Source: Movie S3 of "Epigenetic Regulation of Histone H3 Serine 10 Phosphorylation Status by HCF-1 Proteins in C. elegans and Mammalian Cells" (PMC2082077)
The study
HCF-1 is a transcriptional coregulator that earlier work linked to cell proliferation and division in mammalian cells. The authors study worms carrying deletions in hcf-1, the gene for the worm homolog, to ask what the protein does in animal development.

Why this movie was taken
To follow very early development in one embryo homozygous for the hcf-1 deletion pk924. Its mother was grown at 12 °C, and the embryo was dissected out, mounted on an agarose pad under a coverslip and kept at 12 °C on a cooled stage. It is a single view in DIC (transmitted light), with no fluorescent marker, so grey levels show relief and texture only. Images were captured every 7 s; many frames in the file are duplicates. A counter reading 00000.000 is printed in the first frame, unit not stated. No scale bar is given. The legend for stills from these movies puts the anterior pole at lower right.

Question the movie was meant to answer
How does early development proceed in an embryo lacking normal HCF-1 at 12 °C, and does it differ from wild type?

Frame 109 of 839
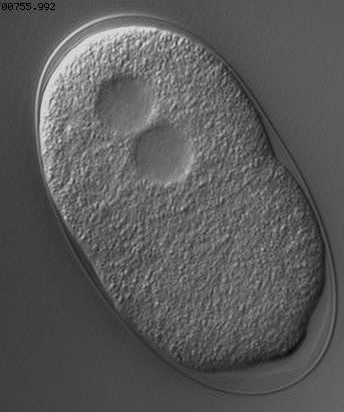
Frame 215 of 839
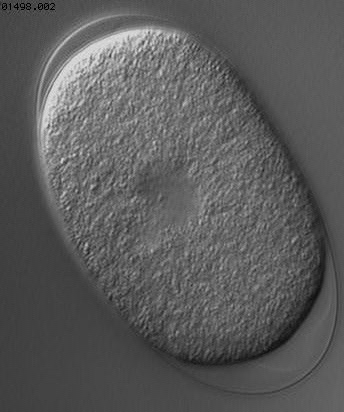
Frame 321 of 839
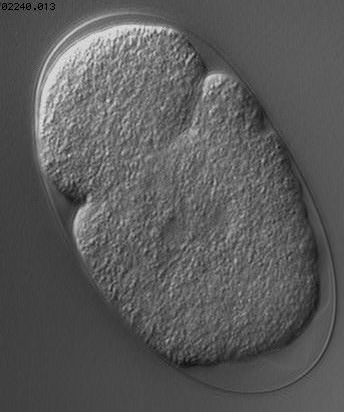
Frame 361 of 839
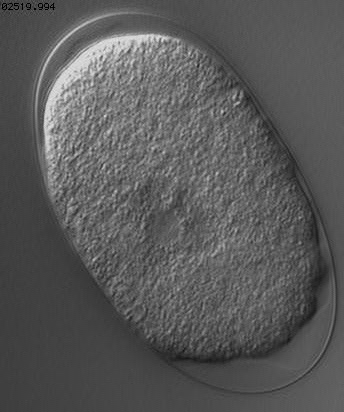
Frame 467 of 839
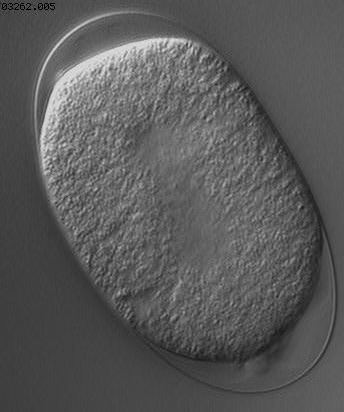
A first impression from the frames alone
A deep posterior-pole infolding resembles a second furrow, raising the idea of a forked or multipolar first spindle. Frames: at about 2016 s the posterior pole carries a broad concavity with a sharp notch, while furrows start on both flanks; it smooths by about 2114 s. The second anaphase only flattens the same pole. In the third cycle, when the posterior cell divides transversely, that pole flattens and forms a very similar notch that becomes a true furrow (frames 727–767). Known: furrows form between asters, and polar cortex is normally less contractile. Inference: two asters or spindle arms may briefly have straddled the posterior pole and induced an ectopic furrow, which would also suit three nuclear compartments afterwards. A burst of polar contractility caused by the long mitosis is the simpler rival.

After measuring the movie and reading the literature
Mutant worm egg briefly dents at its pole
In one of two dividing worm eggs lacking normal HCF-1, the rear end caved in for under four minutes as the front end also drew back, which fits a brief squeeze of the cell surface better than a hidden second furrow, but the cause was not tested.

The worm zygote normally furrows at its middle, while asters keep the polar surface relaxed. In this hcf-1 mutant at 12 degrees, the first reader saw a fold at the posterior pole and asked whether a forked spindle had made a second furrow.

What could not be tested comes first. Nothing marks myosin, microtubules or centrosomes, so cause is inference, and the notch occurs in 1 of 2 mutant embryos and 0 of 1 wild type. The two negative embryos also have less free space at the pole.

The fold itself is real. Posterior concavity is 8.7 px (95th percentile 10.9) before anaphase, reaches 23-27 px within about 30 s of frame 269, stays in place, and is gone by frame 301, about 220 s. The eggshell is steady. The same trace wanders up to 19 px between mitoses, so the notch stands above noise but a supposed weaker repeat at the second anaphase (12-14 px) does not. At the third division the site becomes a true furrow.

The forked-spindle reading is not supported, though not refuted. At onset the clear zone is one long body 5-8 degrees from the long axis, with a single posterior arm under the notch. Against this, side branches are present from about frame 269, and at frames 289-293, with the notch still there, the largest segmented body is transverse. These features are central or anterior and may be reforming nuclei, but the segmentation mask favoured longitudinal angles and had no multipolar control. The authors describe a weak bipolar spindle with a very small posterior aster here, and extra poles as frequent in these mutants.

The anterior edge draws in about 10 px as the notch begins, which a local posterior furrow would not predict. It recovers 56-84 s sooner, so some local posterior effect may remain. I favour a brief contraction involving both poles at mitotic exit (about 65%). That a weak posterior aster failed to relax the pole is one possible cause (about 35%); long mitosis, about 910 s against about 600 s in the one wild type, is another. The first fits published work in which disorganised asters leave ECT-2 on the posterior cortex and Aurora A loss gives ectopic furrows.

Figure 5C, panels f'' and g'', already shows the notch, without comment in the passages read. What is left as new is a description of one event in one embryo. NMY-2 and tubulin imaging in many pk924 zygotes would decide between causes.

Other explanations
1) Two asters or a forked spindle straddling the posterior pole: about 15%. For: authors report extra spindle poles as frequent (data not shown); three nuclear compartments follow; clear-zone side branches and a transverse body at 289-293; same site furrows in cycle 3. Against: one posterior arm at onset; the side branches are central or anterior, not posterior, and may be reforming nuclei; the anterior pole draws in too. Not refuted: DIC shows one plane.
2) Contraction caused by long mitosis alone: about 15% (within the 65% contraction class). For: about 910 s from fading of pronuclear outlines (frame about 139) to the notch, against about 600 s from envelope breakdown to furrowing in the one wild type (13 to 23 min, Fig. 5). Not separable from weak asters.
3) Unspecified contraction or loose shell/mounting as cause or permissive condition: about 15% (within the 65%). For: largest free polar space of the three embryos. Against: nothing tested.
4) Pulling by the rocking posterior aster: about 5%. Against: broad notch that stays at one ray.
5) Something else, including shape change out of the focal plane: about 15%. Drift and focus jump are excluded by the steady eggshell.

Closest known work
Nearest for this event: PMC2082077 (opened), same embryo, notch pictured but not described. Nearest mechanism: PMC9799973 (opened, passages): asters and AIR-1 remove ECT-2 from the posterior cortex; SPD-5 loss leaves ECT-2 there; AIR-1 loss gives ectopic furrows; ZYG-9 loss gives a furrow at the posterior pole with the spindle lying near it. Same: posterior furrow-like activity when asters are abnormal. Differs: other genes, fluorescent markers, and here a longitudinal spindle reaching mid-embryo. Left as new: only a description of a reversible posterior notch with anterior retraction in one pk924 zygote. Others opened in passages: PMC7401816 (astral dynein clears polar myosin), PMC12188313 (ECT-2 depends steeply on centrosome distance at 10-20 um), PMC6803361 (compression changes cortical flow), PMC2323969 (actin depletion: failed cytokinesis, karyomeres). PMC5839786 (Mangal 2018, TPXL-1) could not be opened.

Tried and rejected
Texture segmentation followed the eggshell. Two contour methods gave unstable depths and were discarded; the third is used but has the noise stated above. Flank kymographs missed the furrows. Spindle segmentation breaks up at frames 289-297 and then gives transverse angles (78-89 degrees), reported as against the bipolar reading. The S1 gap measure has a 4 px floor and is used only for sign. An earlier version of this report said the second anaphase repeats the notch weakly by measurement, and that the anterior retraction matched the notch exactly; both are withdrawn. All 40 calls are spent, so no further test (unmasked spindle segmentation, control on S1/S2, flank depth) could be run.

